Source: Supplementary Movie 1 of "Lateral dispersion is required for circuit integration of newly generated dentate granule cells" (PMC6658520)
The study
The authors label newborn granule cells in the hippocampus of adult mice with viruses and use live imaging, recordings and genetic manipulation to study what these cells do in their first days, before they join the circuit.

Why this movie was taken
It is part of the basic description of unmanipulated newborn cells in vivo. Adult mice (6–8 weeks) received a GFP retrovirus in the dentate gyrus to birth-date new cells; bright signal is GFP in infected cells. Two days later a GRIN lens was implanted with its focal plane at the subgranular zone, and after recovery cells were filmed through a miniature endoscope in freely moving mice, about 5–6 days after infection. Single greyscale panel, one focal plane; cells can leave focus. The methods describe five frames every 10 min combined into one projection, but the printed clock runs from 00:00:00 to 09:45:00 over 40 frames, about 15 min apart. Scale bar 100 µm.

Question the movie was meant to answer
Do newborn cells change position or shape over these hours, and if so, how?

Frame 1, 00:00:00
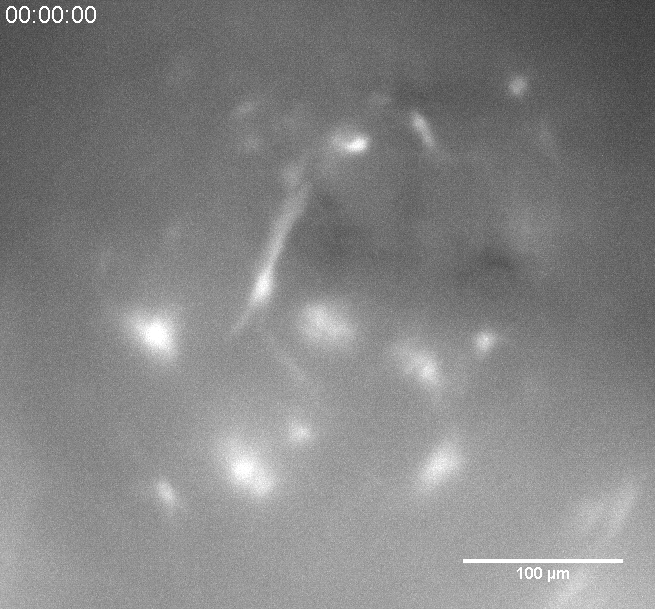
The dentate gyrus keeps making neurons in adulthood: stem cells and progenitors in the subgranular zone, the thin layer beneath the granule cells, produce neuroblasts that mature into granule cells. Because this type of retrovirus integrates only in dividing cells, GFP marks progenitors caught in division and their progeny, now about 5–6 days on. In other work, cells of this age are mostly neuroblasts or very immature neurons without a settled dendritic tree; they can move tangentially within the subgranular zone before shifting radially and growing dendrites. The movie asks whether their somata travel or their processes remodel over hours in a behaving mouse.

At the start, the labelled cells are sparse and differ in shape. The clearest has a spindle-like soma with a thick process of roughly 60 µm on one side and a shorter, thinner one on the other, a polarised form that would suit a migrating neuroblast but also a young neuron extending a neurite. Several others look compact or short and elongated; the broad, hazy signals are probably somata or sister-cell clusters outside the focal plane, so missing processes there do not prove simple morphology. One frame cannot show movement, and GFP alone does not establish each cell's fate.

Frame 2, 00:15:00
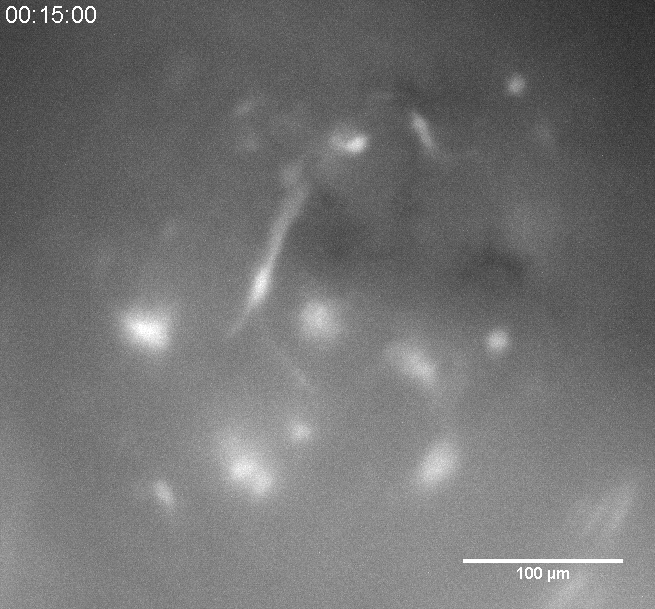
The labelled population is already behaving unevenly: one small, compact cell changes position while the spindle-shaped cell stays put. The compact cell on the far side of the hazy group shifts about 8 µm away from that group and looks rounder, having lost its slight taper. Most sharp cells, including the spindle cell, move only 1–2 µm, and in the opposite direction, so drift of the whole tissue does not explain it. One displacement could be the soma jump of saltatory migration, in which microtubules and actomyosin move the nucleus forward, but a tilt or local tissue shift remains possible until the cell keeps going.

The spindle cell keeps its thick process and thin opposite one, so a polarised shape does not by itself mean the soma is advancing. Among the blurred cells, the bright one beside it changes outline, and the nearest hazy patch shrinks from a broad, lobed form to a rounder one. Sister cells rearranging or a cell leaving the focal plane would look alike here.

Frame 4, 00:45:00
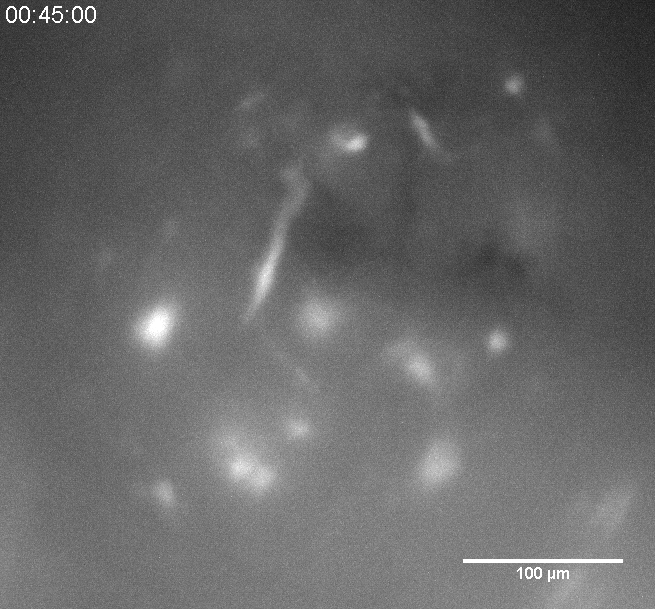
The spindle cell is now on the move, so the earlier view that it was only polarised needs revising: its soma advances about 4–6 µm over 30 min toward the thick process, which acts as a leading process. The thin opposite process draws in by roughly 12 µm, in two similar 15-min steps, and the soma narrows and lengthens. The far end of the leading process holds its position and looks more bent, so the soma is travelling into a process already laid down. In other migrating neurons, dynein pulls the nucleus forward along microtubules while actomyosin squeezes from the rear [PMC7490296]; that probably applies here, although defocus could hide part of the tail.

The bright neighbour also shifts about 6 µm toward the spindle cell and compacts from a lobed to an oval outline, perhaps a soma advancing or turning. Most other cells stay within 1–3 µm, which argues against tissue drift. The compact cell that shifted earlier now barely moves, so its displacement was either one step before a pause or a passive shift.

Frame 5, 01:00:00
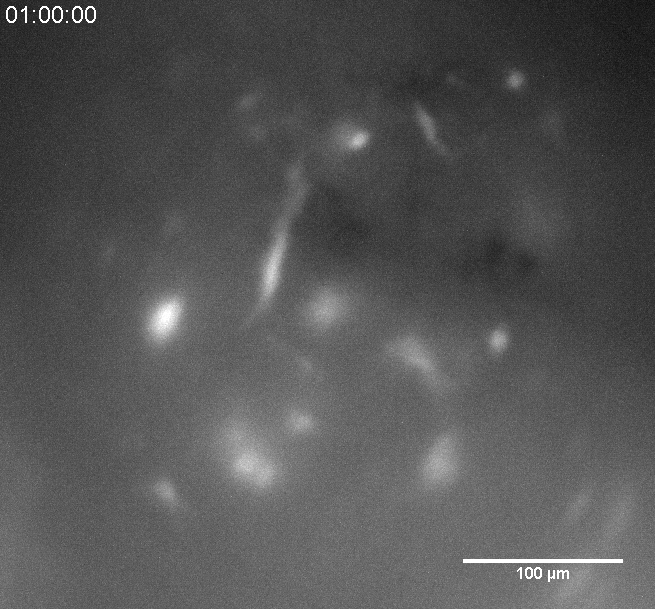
The spindle cell makes no clear somal advance of its own in this interval. Its soma shifts about 4 µm, roughly 3 µm of it toward the leading process, but the bright neighbour and the hazy cell on its other side move 7 µm the same way and the clusters behind it 2–4 µm, so local tissue movement or a focal shift can account for it. After the step before, the soma is probably pausing.

The trailing process thins to a fine tapering strand, and its end stays within about 2 µm of where the earlier withdrawal left it. That shortening therefore lasts, which suggests that the rear really let go and drew in rather than only going out of focus.

A hazy cell farther away now appears as a tapered band instead of a rounded patch. It may be elongating, but paired somata in the nearby cluster blur together at the same time, so a change in focal depth could equally expose its shape. The small compact cell that moved earlier remains nearly stationary.

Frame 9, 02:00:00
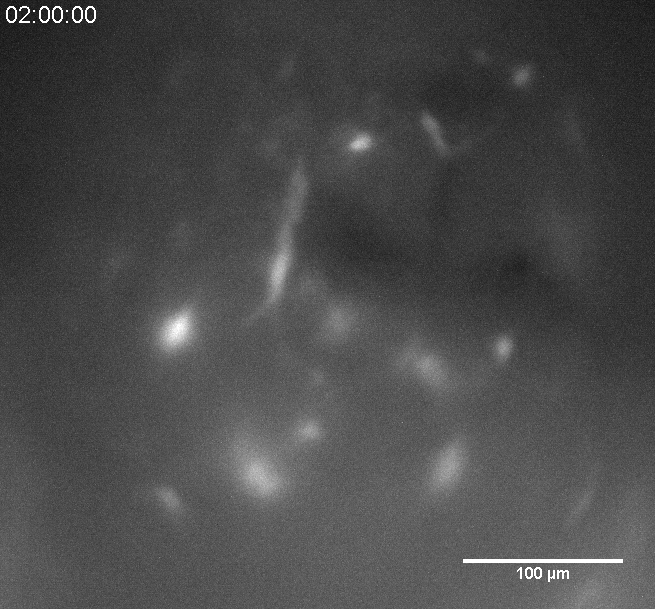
The spindle cell keeps its migratory form and probably makes a small net advance. Its soma moves little in the field, while the two flanking cells and the clusters behind it shift together, by up to about 10 µm for the flanking pair. Measured against those neighbours, the soma gains several micrometres toward its leading process, but uneven tissue movement could produce part of that. The soma-to-tip distance stays about the same, so this hour gives no further evidence of the nucleus moving into a fixed process. The tip may be extending as the soma follows, or the soma may be pausing. The trailing process persists.

The slender cell on the far side of the leading tip shows a fine, curved process of about 20–25 µm at one end. A fainter process leaves the same end in the first three frames, is hard to see around 01:00, and is clear again from 01:30, so the cell probably had this neurite all along and it has come back into focus, perhaps with some growth.

The tapered band becomes compact, then band-like, then compact again, so its earlier apparent elongation was probably focal. The bright neighbour's shared motion also weakens the case for its own somal advance.

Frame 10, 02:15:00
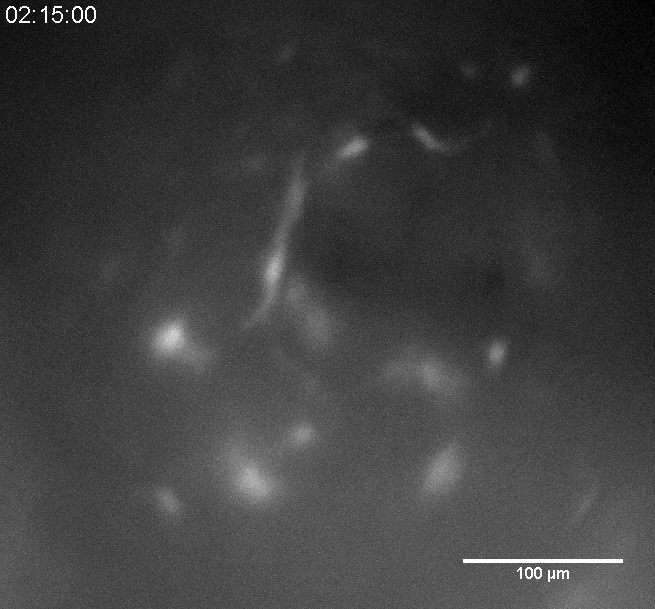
The spindle cell's soma holds its place while the tissue around it slips back. Most neighbouring cells shift together by about 5 µm, away from its leading tip, yet its soma does not follow them along its own axis and so gains roughly 2–3 µm on them, a small advance at best. The soma-to-tip distance stays the same or shortens slightly, so nothing shows the front moving ahead. The bright cell body becomes more compact, its rear thinning into a distinct tail, as expected if the nucleus moves forward and leaves cytoplasm behind.

The slender cell beyond the tip reorients and appears shorter, and its curved process remains, now traceable to about 30 µm. The compact cell nearest the tip tilts and lengthens at the same moment, so a local tilt of the tissue may explain both.

The bright neighbour puts out a blurred side lobe, and the hazy neighbour dims and spreads into a band. The clusters behind them keep their brightness and size, so a shared loss of focus is unlikely; these two cells are probably changing shape or depth themselves.

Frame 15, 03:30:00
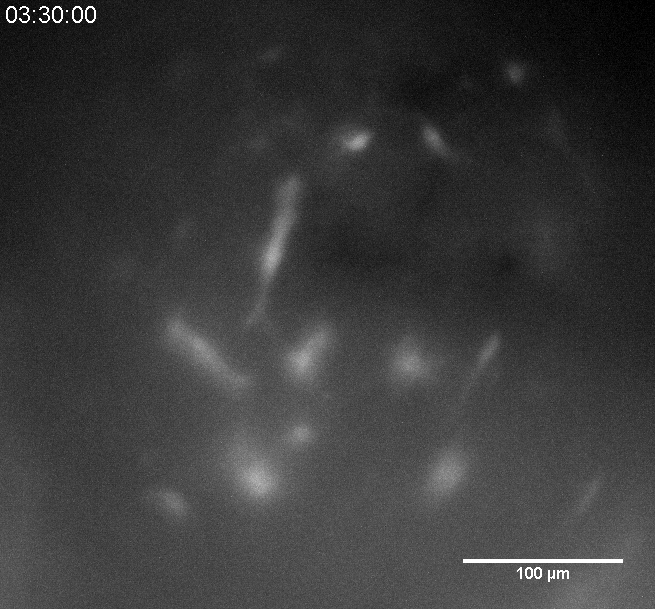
Several cells now remodel in different directions, which tissue drift or one focal shift cannot easily produce. The spindle cell's soma advances about 10 µm while the leading tip blunts and draws back by a similar amount, shortening the soma-to-tip distance by about 20 µm. Reference somata behind it shift only a few micrometres. The nucleus is probably being pulled into a shrinking leading process.

The bright neighbour extends its side lobe steadily into a thick process toward the spindle cell's rear, until the whole cell spans about 60 µm. Its brightest part then spreads and shifts some 15–20 µm along that axis between 02:45 and 03:30, as if the soma were entering the arm. The hazy neighbour rounds up by 02:45, then elongates along a new, roughly crossing axis, suggesting repolarisation.

The small compact cell becomes a spindle with a fine process, about 50 µm overall, after its long pause. Dynamic microtubules and actin probably drive such exploratory switching, though defocus may still exaggerate some lengths.

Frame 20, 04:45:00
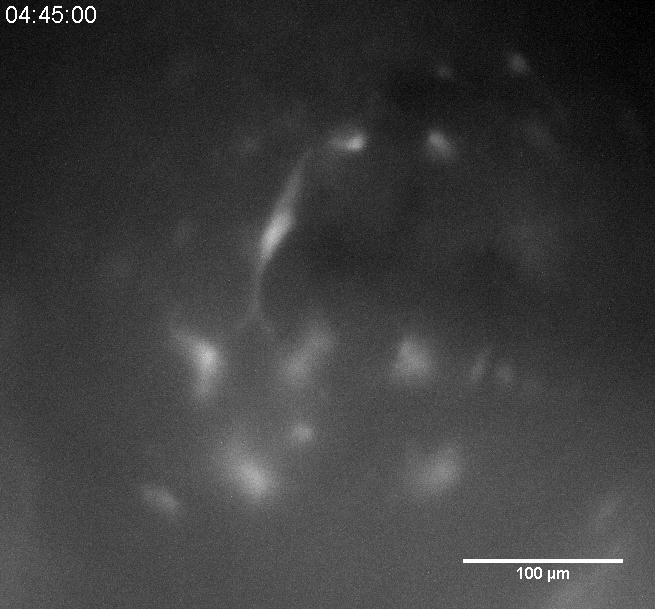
The spindle cell resumes outgrowth at its front while its soma follows. Its leading tip advances about 15–20 µm and tapers to a fine point, and the soma moves 10–15 µm the same way while most reference cells shift only a few micrometres. The earlier shortening of the leading process was therefore temporary. The trailing process does not follow: it stretches by about 10 µm behind the soma, and its end, now clearly forked, stays nearly fixed. The fork is probably attached to its surroundings, so the nucleus and cytoplasm move forward along a cell that is still held at the rear.

The bright neighbour completes a somal translocation into the arm it had built. Its brightest part moves another 10 µm along the arm by 03:45, about 25 µm in all, and by 04:00 a compact soma sits halfway along the former arm, with a thin process left where the soma used to be. From 04:15 it sends a thick process of about 25 µm in a new direction.

The slender cell shortens to a rounded soma and its curved process disappears. The round cell beyond it, compact until now, shows a thin process of about 40 µm from 04:15. The former compact cell loses its fine process, then appears as two faint spots. Division is possible, but defocus or local motion could do the same.

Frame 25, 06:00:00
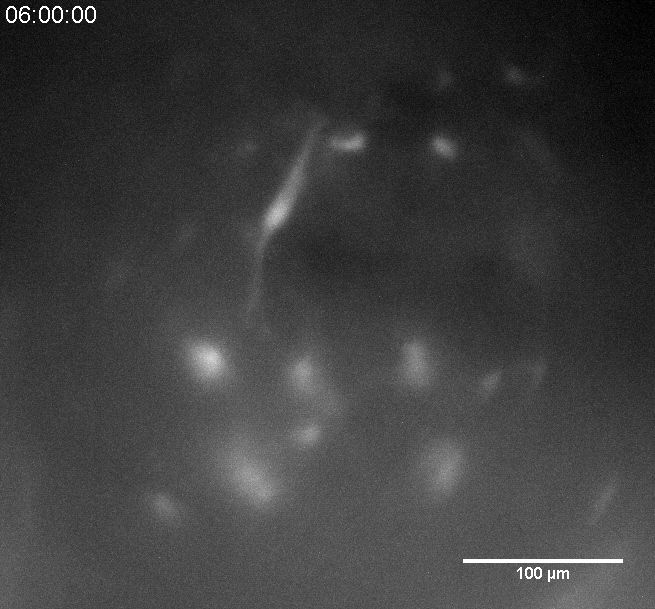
The spindle cell now moves in two phases, front first and then soma, as in saltatory neuroblast migration. Its leading tip advances fairly steadily by about 16–20 µm and passes beside the compact cell nearest it, while its soma creeps only about 3–5 µm until 05:30, then advances roughly 7 µm by 06:00. Nearby cells shift only about 3 µm, so this is real progress. The leading process probably gains traction before microtubule motors and actomyosin bring the nucleus forward. The trailing process thins and stretches by another 10 µm or so; its fork fades, but its end stays nearly fixed, so the rear has not yet let go.

The bright neighbour loses both arms, mostly by 05:00, and stays compact, so its new process was not a lasting repolarisation. The hazy neighbour also compacts, then shows a faint extension on a crossing axis; defocus may contribute to both changes.

The round cell beyond the slender one keeps its thin process of about 40 µm until 05:15. The process then shortens and thickens near the soma, and by 06:00 it is a short hook pointing to a new side, so this cell too is redirecting its front. The faint spots vary in number and spacing, giving no support for division.

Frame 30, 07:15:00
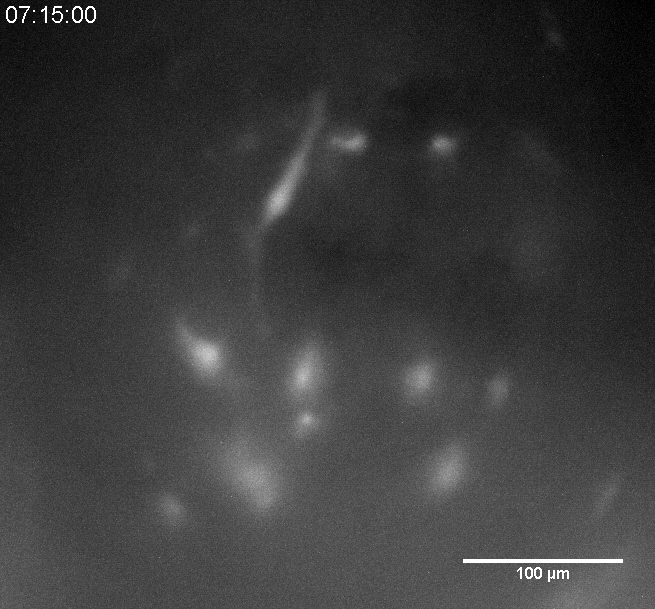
The spindle cell keeps migrating, with its front again outpacing its soma. The leading process extends about 17 µm past the compact cell beside it, mostly by 06:30 and again at the end, while the soma advances only 7–9 µm in small steps. That compact cell and the rounded slender cell beyond it barely move, so this is active progress, and the soma-to-tip distance grows by about 9 µm, probably preparing a further nuclear advance. The trailing process dims, but its faint far end stays put to within about 8 µm. Cytoplasm is probably draining forward from a tail still attached, though defocus could add to the dimming.

The bright neighbour starts protruding again from about 06:30: a thick stub tapers by 07:15 into a process reaching roughly 25 µm from its nearly stationary soma. Its compaction was therefore another pause in repeated probing. The hazy neighbour lengthens late, but sharpens as it does, so focus may explain that.

The round cell beyond the slender one translocates abruptly: its soma jumps about 22 µm toward its hooked process between 06:00 and 06:15, then about 16 µm more along a turned path by 06:30, while nearby cells stay put. A small faint cell beside it drifts some 25 µm the other way before fading, if both identities hold. The former compact cell's second spot fades by 06:30, still giving no support for division.

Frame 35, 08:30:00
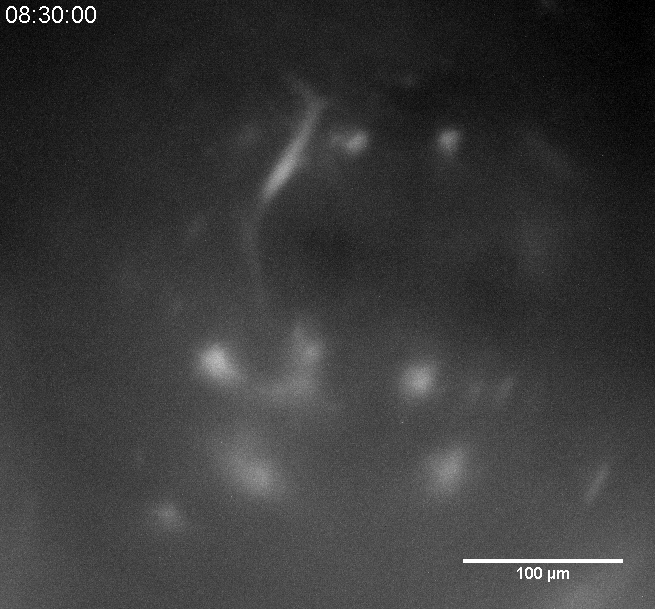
The spindle cell now brings its soma forward, as the long leading process built earlier had suggested. The soma advances roughly 15–20 µm while the compact cell beside its tip and the clusters behind it barely move, and its bulge narrows into a rod. The old leading end stops and pulls back slightly, then sends out an oblique branch from about 08:00 that reaches 20–25 µm. The cell is probably probing a new heading while motors and actomyosin move the nucleus, as in other branching migrating neurons. The trailing process is very faint, but its visible far end shifts little, with no sustained withdrawal, so the soma's advance lengthens the tail again.

The bright neighbour loses its process by 07:45, and a faint arm appears on the opposite side, reaching the hazy neighbour as that cell becomes forked. Either cell could own the arm, and overlap does not prove contact. A small cell that had kept its place behind the hazy neighbour for seven hours is also no longer separate after 07:15. It may have moved into the hazy signal, so the fork could include two cells, or it may have left the focal plane.

The former compact cell stretches into a streak before appearing as two spots again, which favours one elongated cell with a thin or defocused middle over division.

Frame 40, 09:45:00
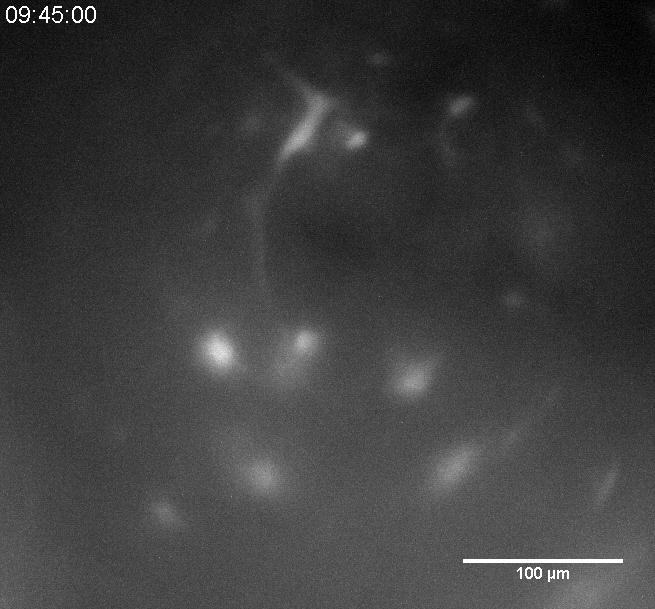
The spindle cell brings its soma up to the branch point of its leading process, completing another front-first, soma-second cycle. Its soma advances roughly 20 µm, most clearly from 09:15 to 09:30 (about 8 µm past still neighbours); the last shift of about 7 µm is partly shared with cells behind it. The oblique branch lengthens to about 40 µm, so it is probably becoming the new leading process. A second, shorter branch of about 15 µm leaves the same point on the other side around 09:00–09:30 and shrinks by the end, so the front forks and one arm is favoured. The trailing end stays put.

The rounded slender cell jumps about 14 µm relative to the tissue between 08:45 and 09:00, leaving a curved process behind, as in saltatory migration; its later shift at 09:45 may be partly tissue movement. The bright and hazy neighbours lose their shared arm at the end, another transient protrusion.

The former compact cell's two signals now separate: a small spot travels some 35 µm in the last 45 min, while a long streak lines up with a hazy soma. Two motile cells now seem likelier than one elongated cell, though tracking is uncertain.

Newborn cells here change both position and shape, unevenly and reversibly.

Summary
Dividing progenitors of the subgranular zone incorporated the retrovirus, so GFP shows their progeny 5–6 days later, probably mostly neuroblasts and very immature neurons. The spindle cell migrates by extending a leading process and then moving its soma into it. Its soma travels about 95 µm in 9 h 45 min, about 10 µm/h on average, in uneven steps. Its front draws back by 03:30, regrows by 04:45 and outpaces the soma until 07:15. The soma then advances, reaching the base of a forked front, whose longer oblique branch is about 40 µm, by 09:45. Meanwhile, its trailing process lengthens from about 30 to 90 µm. Microtubule motors and actomyosin probably drive these steps, as in other migrating neurons [PMC7490296], but neither is labelled here.

The bright neighbour elongates to about 60 µm by 03:30, moves its soma some 25 µm into the new arm by about 04:00, rounds up, then sends out and withdraws further arms. Its soma ends about 40 µm from its start. The slender cell rounds up, loses its curved process and later jumps, ending about 25 µm away. The round cell beyond it grows a 40 µm process, then jumps about 40 µm in half an hour. The compact cell that the spindle cell passes changes outline but stays within a few micrometres.

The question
Yes: some newborn cells change both position and shape over hours. The movie answers this clearly for the spindle cell. Frames 00:00, 03:30, 06:00 and 09:45 show its soma advancing past reference cells that shift by only about 3–12 µm. The bright neighbour's elongation at 03:30 and compaction by 06:00 show reversible remodelling, with net movement as well.

For the population, the answer is partial. Few cells are sharp, tissue and focal shifts mimic small changes, and some identities are uncertain. One projected plane cannot separate tangential from radial movement, and one movie gives neither the frequency nor the mechanism.

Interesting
1. The spindle cell's trailing process stretches while its far end stays nearly fixed from about 03:30 onward, although migrating neurons are usually described with a short trailing process [PMC7490296]. It could be an adhesive tether or a nascent axon left behind the soma. Stretching is fairly certain; identity is a guess. Labelling adhesion and axonal markers, or severing the process by laser, would test this.

2. Its soma arrives at the branch point while the oblique branch lengthens to about 40 µm and a shorter opposite branch appears and shrinks. Branching may let the cell choose a new heading before committing its nucleus. I am confident of the branches, less so of steering, because the turn is not seen. Longer volumetric imaging with labelled nuclei and centrosomes, or ablation of one branch, would test it.

3. The bright neighbour's soma moves partway along its first arm, and the round cell jumps toward the hooked process it had just formed, yet other arms come and go without movement. Some transient arms may therefore carry the soma while others only probe. Confidence is moderate, given the blur. Three-dimensional tracking of many cells, correlating arm direction with later soma movement, would test it.

